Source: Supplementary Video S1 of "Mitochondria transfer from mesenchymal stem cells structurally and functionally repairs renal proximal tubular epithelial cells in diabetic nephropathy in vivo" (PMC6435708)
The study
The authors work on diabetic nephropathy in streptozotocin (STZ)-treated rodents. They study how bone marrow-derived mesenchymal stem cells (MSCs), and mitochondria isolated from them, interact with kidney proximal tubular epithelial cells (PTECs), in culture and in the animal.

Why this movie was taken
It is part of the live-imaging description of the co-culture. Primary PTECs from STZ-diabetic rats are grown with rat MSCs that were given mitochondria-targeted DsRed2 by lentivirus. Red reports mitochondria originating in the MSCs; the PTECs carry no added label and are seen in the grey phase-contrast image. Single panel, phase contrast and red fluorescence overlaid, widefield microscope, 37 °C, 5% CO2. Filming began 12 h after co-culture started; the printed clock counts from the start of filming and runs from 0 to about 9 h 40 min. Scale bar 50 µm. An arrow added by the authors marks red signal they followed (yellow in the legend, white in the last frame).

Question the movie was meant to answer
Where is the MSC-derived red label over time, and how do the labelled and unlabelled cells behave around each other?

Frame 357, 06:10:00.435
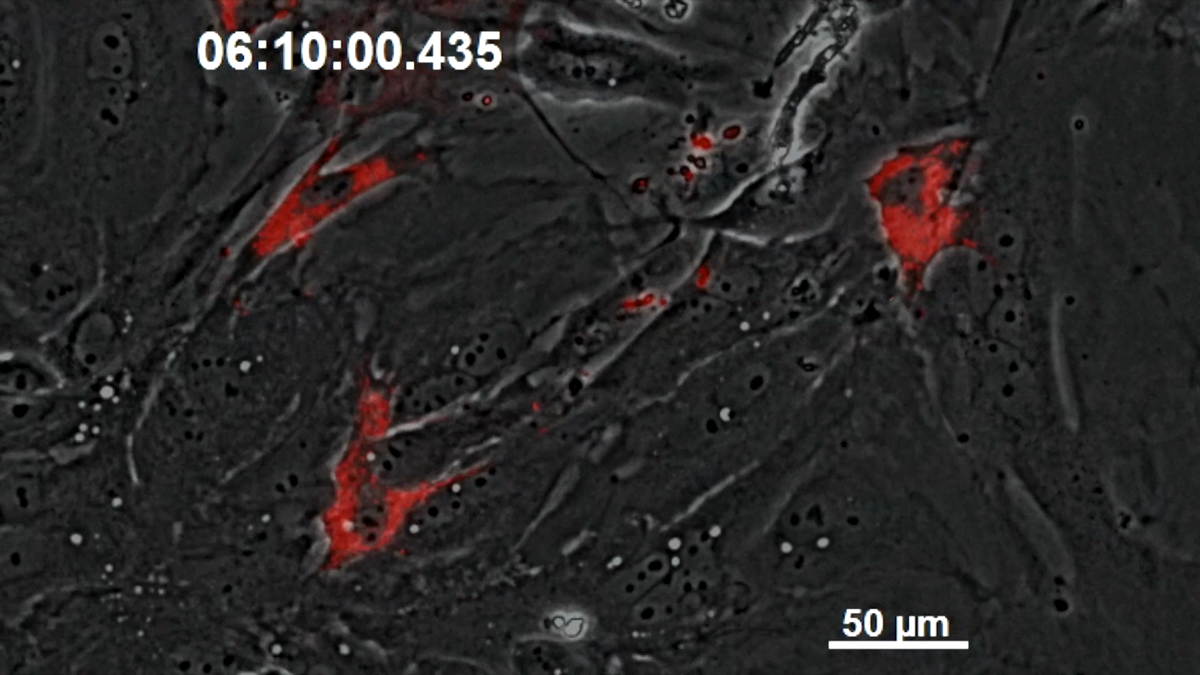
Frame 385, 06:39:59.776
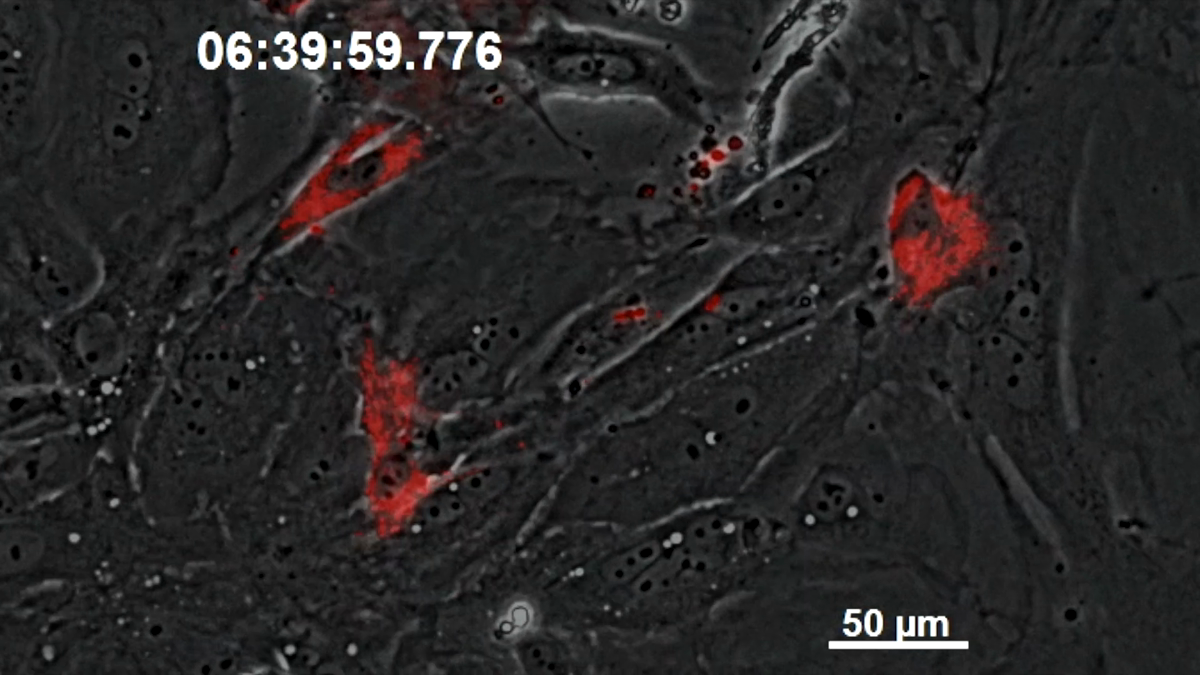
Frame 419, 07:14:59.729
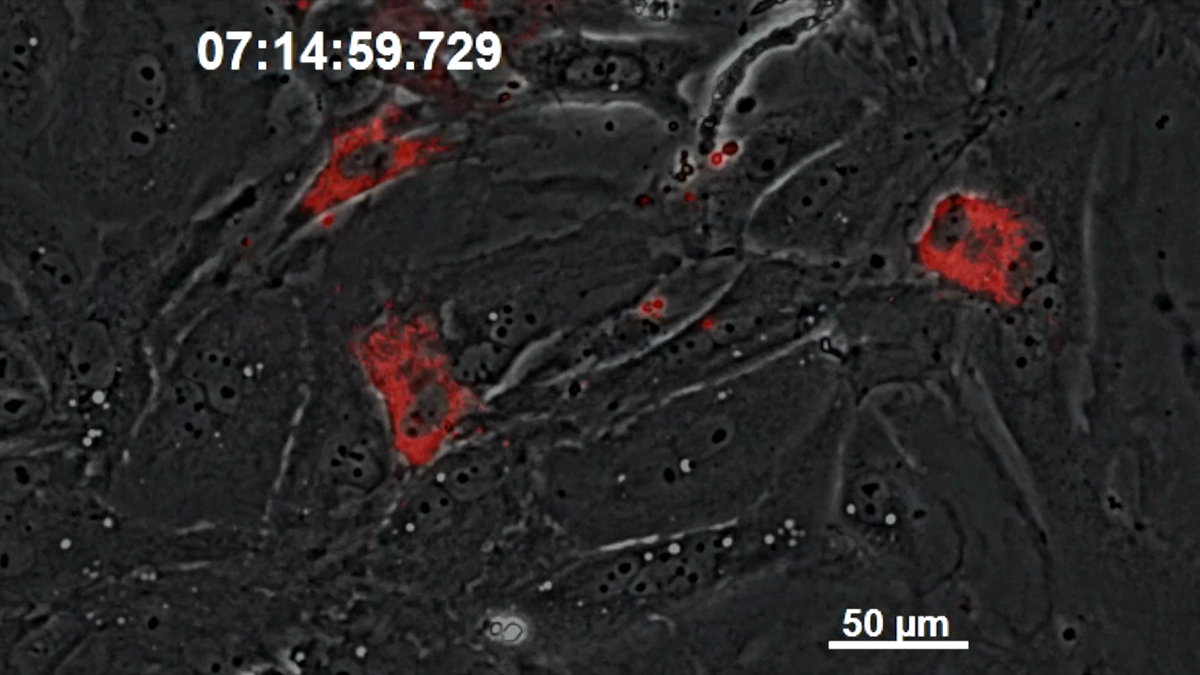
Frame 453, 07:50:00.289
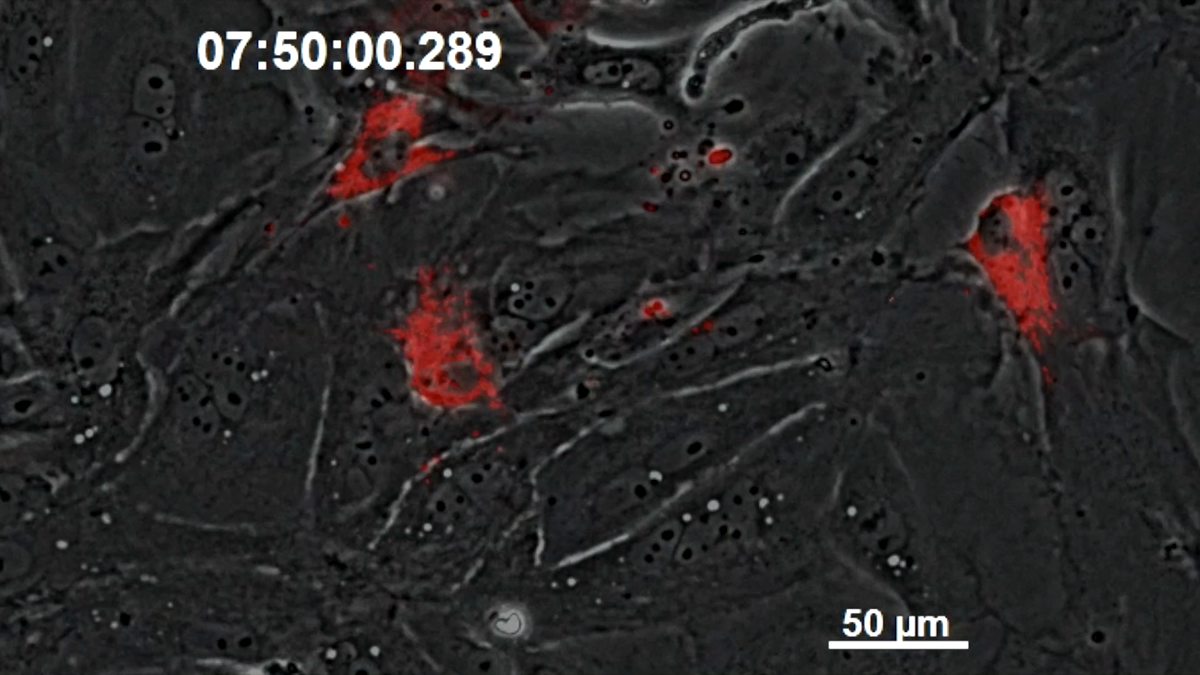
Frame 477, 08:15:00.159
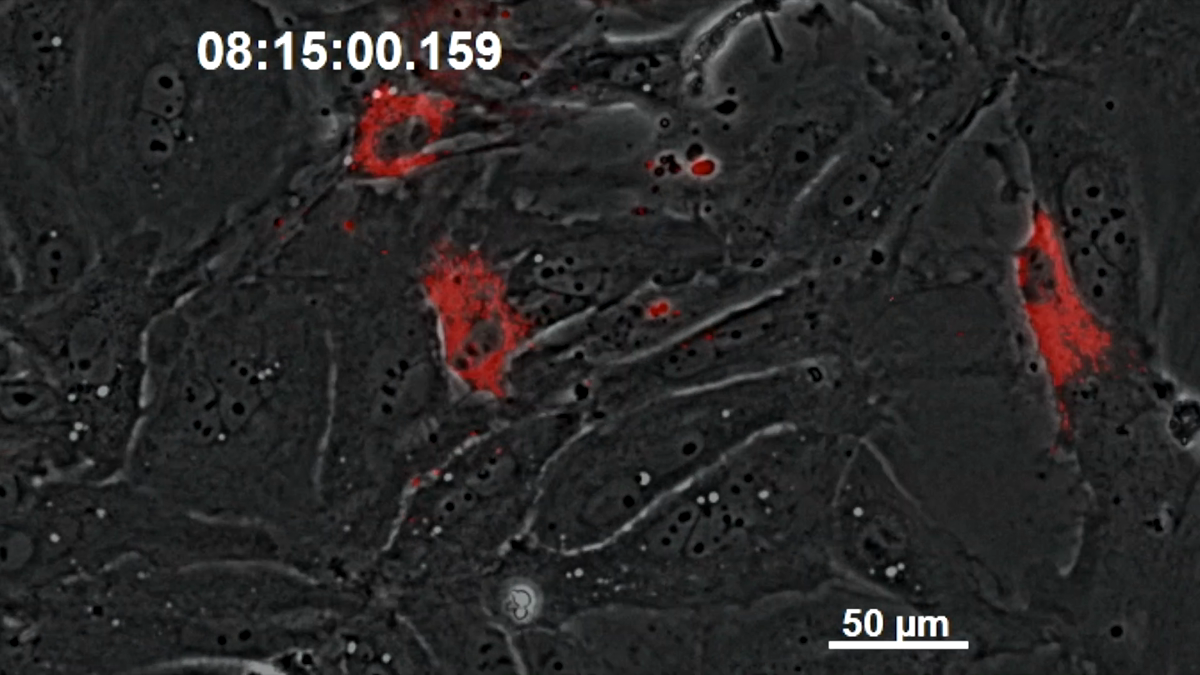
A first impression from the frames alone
Two packets apparently from the same MSC trail, only about 10-25 µm apart, have opposite fates. Seen: by the measurements in the notes the arrowed packet loses about 87% of its DsRed2 from 6:10 to 9:40, while the clumps across the border lose about 10% and the MSCs stay bright. The arrowed packet also shrinks to a dot, splits and loses one punctum. The neighbouring clumps act as an internal control against general bleaching or focus drift. Inference: the two lie in different compartments or hosts, for example a degradative compartment against the cell surface, or hosts with different lysosomal capacity. Local depth change remains possible. In diabetic PTECs such host variation could decide whether shed mitochondria persist.

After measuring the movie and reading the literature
Two donor fragments: one faded, one lasted
In one pair of red-labelled fragments apparently left by the same stem cell on either side of a cell border, the fragment the authors followed faded almost completely within about five hours, while its neighbour kept most of its signal for a further 24 hours and is the one followed in the paper's second movie.

The tests that would give the cause, depth stacks, a lysosome marker and a second reporter, cannot be run on these movies. What follows is one pair in one field.

A migrating stem cell leaves a beaded red trail as it pulls back. Two pieces, apparently from that trail, become neighbours across a bright border. The authors' arrow follows one, which slips past the border and settles beside a nucleus. The other, a cluster of round dots, stays on the far side.

Their fates differ. Between 6:10 and 9:40 the arrowed piece loses 81-87% of its red, shrinks and splits, and the side piece also disappears. The clump loses about 14%, perhaps understated because the display is near its ceiling. Stem cells keep their brightness. The fading piece keeps a steady distance from a host nucleolus and shrinks without visible blur. Nucleolus contrast does fall by a third, so depth change is unlikely but not excluded. About a quarter of the packet's red had gone before it crossed the border, which weakens the idea that entry started the loss.

Video S2 extends the comparison. It is the same field a little later, recognised by clumps, paired nuclei, the stem cell and the last red dot; automatic registration failed. There the dot becomes undetectable by about 1.25 h, leaving at most a faint reddish line between nuclei, while the clump keeps about 67-84% of its signal for 24 h and ends beside dark granules. The paper's Figure 2a stops at 6 h, before most of the fade, and its 24 h statement cites S2, whose arrow marks the clump. That statement is true of the clump; it is not the fate of the packet in the figure.

Digestion is my leading guess; dispersal or fusion is the main rival. Mitochondria-targeted DsRed can form aggregates, and aggregates of its relative mCherry were lysosomal, so the survivor could be residue rather than healthy mitochondria. Host, compartment and cargo cannot be separated with one pair. Other fragments range from stable to quickly lost, 11 fast and 6 long-stable among about 40 imperfect tracks, so the pair may sample a broad spread. The link to diabetes is untested, and S3 and S4 gave no repeat.

Mixed fates of transferred mitochondria are established; the closest paper opened is PMC7330858. What is new is a timed pair and a caution for reading the source movies, not a new phenomenon.

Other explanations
1. Dispersal or fusion below the display floor (about 25%). FOR: it splits; faint line in S2. AGAINST: side dot fades too; no diffuse red seen, though the black level would hide it.
2. Depth or focus change of the packet alone (about 10%). FOR: one widefield plane; nucleolus contrast falls by a third. AGAINST: it shrinks without visible blur, and was not seen to return in the 24 h of S2 frames viewed.
3. Other or undetermined, including a non-PTEC host such as an unlabelled MSC (labelling was about 80%) (about 15%).
Cutting across these: the difference may be in cargo, with the persistent clumps being lysosomal DsRed aggregates rather than mitochondria. FOR: mito-DsRed formed aggregates in 54% of cells in another cell type; the lysosomal location was tested for mCherry. AGAINST: both look like pieces of one trail.
Excluded for this pair: general bleaching, gain change, repeated frames.
Diabetic host lysosomal capacity: untested; there is no healthy-cell movie.

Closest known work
Nearest opened: PMC7330858, MSC mitochondria in ocular cells by live imaging; transferred mitochondria degraded by lysosomes or expelled in vesicles, though host lysosome signal was independent of donor mitochondria within 48 h. Same: MSC donor, more than one fate. Left as new: one adjacent pair timed through disappearance of one and 24 h retention of the other.
PMC13340441 (opened): two lysosomal destinations for transferred mitochondria, in HeLa cells with import failure.
PMC5727261 (opened): isolated mitochondria in heart cells; most escape and fuse, some degraded; up to 4 h.
PMC13655360 (opened): review; fates may coexist, frequencies and persistence poorly resolved; tracer can outlast organelle.
PMC9674635 (opened): DsRed and mCherry aggregates can be mistaken for transferred mitochondria.
PMC9512794 (abstract only): individual phagosomes degrade at different rates.
PMC12599881 (abstract only): shed axonal mitochondria degraded by astrocytes.

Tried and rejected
General bleaching, gain change and duplicate frames; drift from the host; automatic S1-S2 registration (failed), replaced by landmarks; S3 whole-field red as a repeat (background shifts); a fragment census as a frequency (merges and swaps); a clean link between border crossing and onset of fading (contradicted by). Size dependence was judged by eye only and is not excluded. The clumps' small satellite was resolved only intermittently, so within-host agreement is not established.

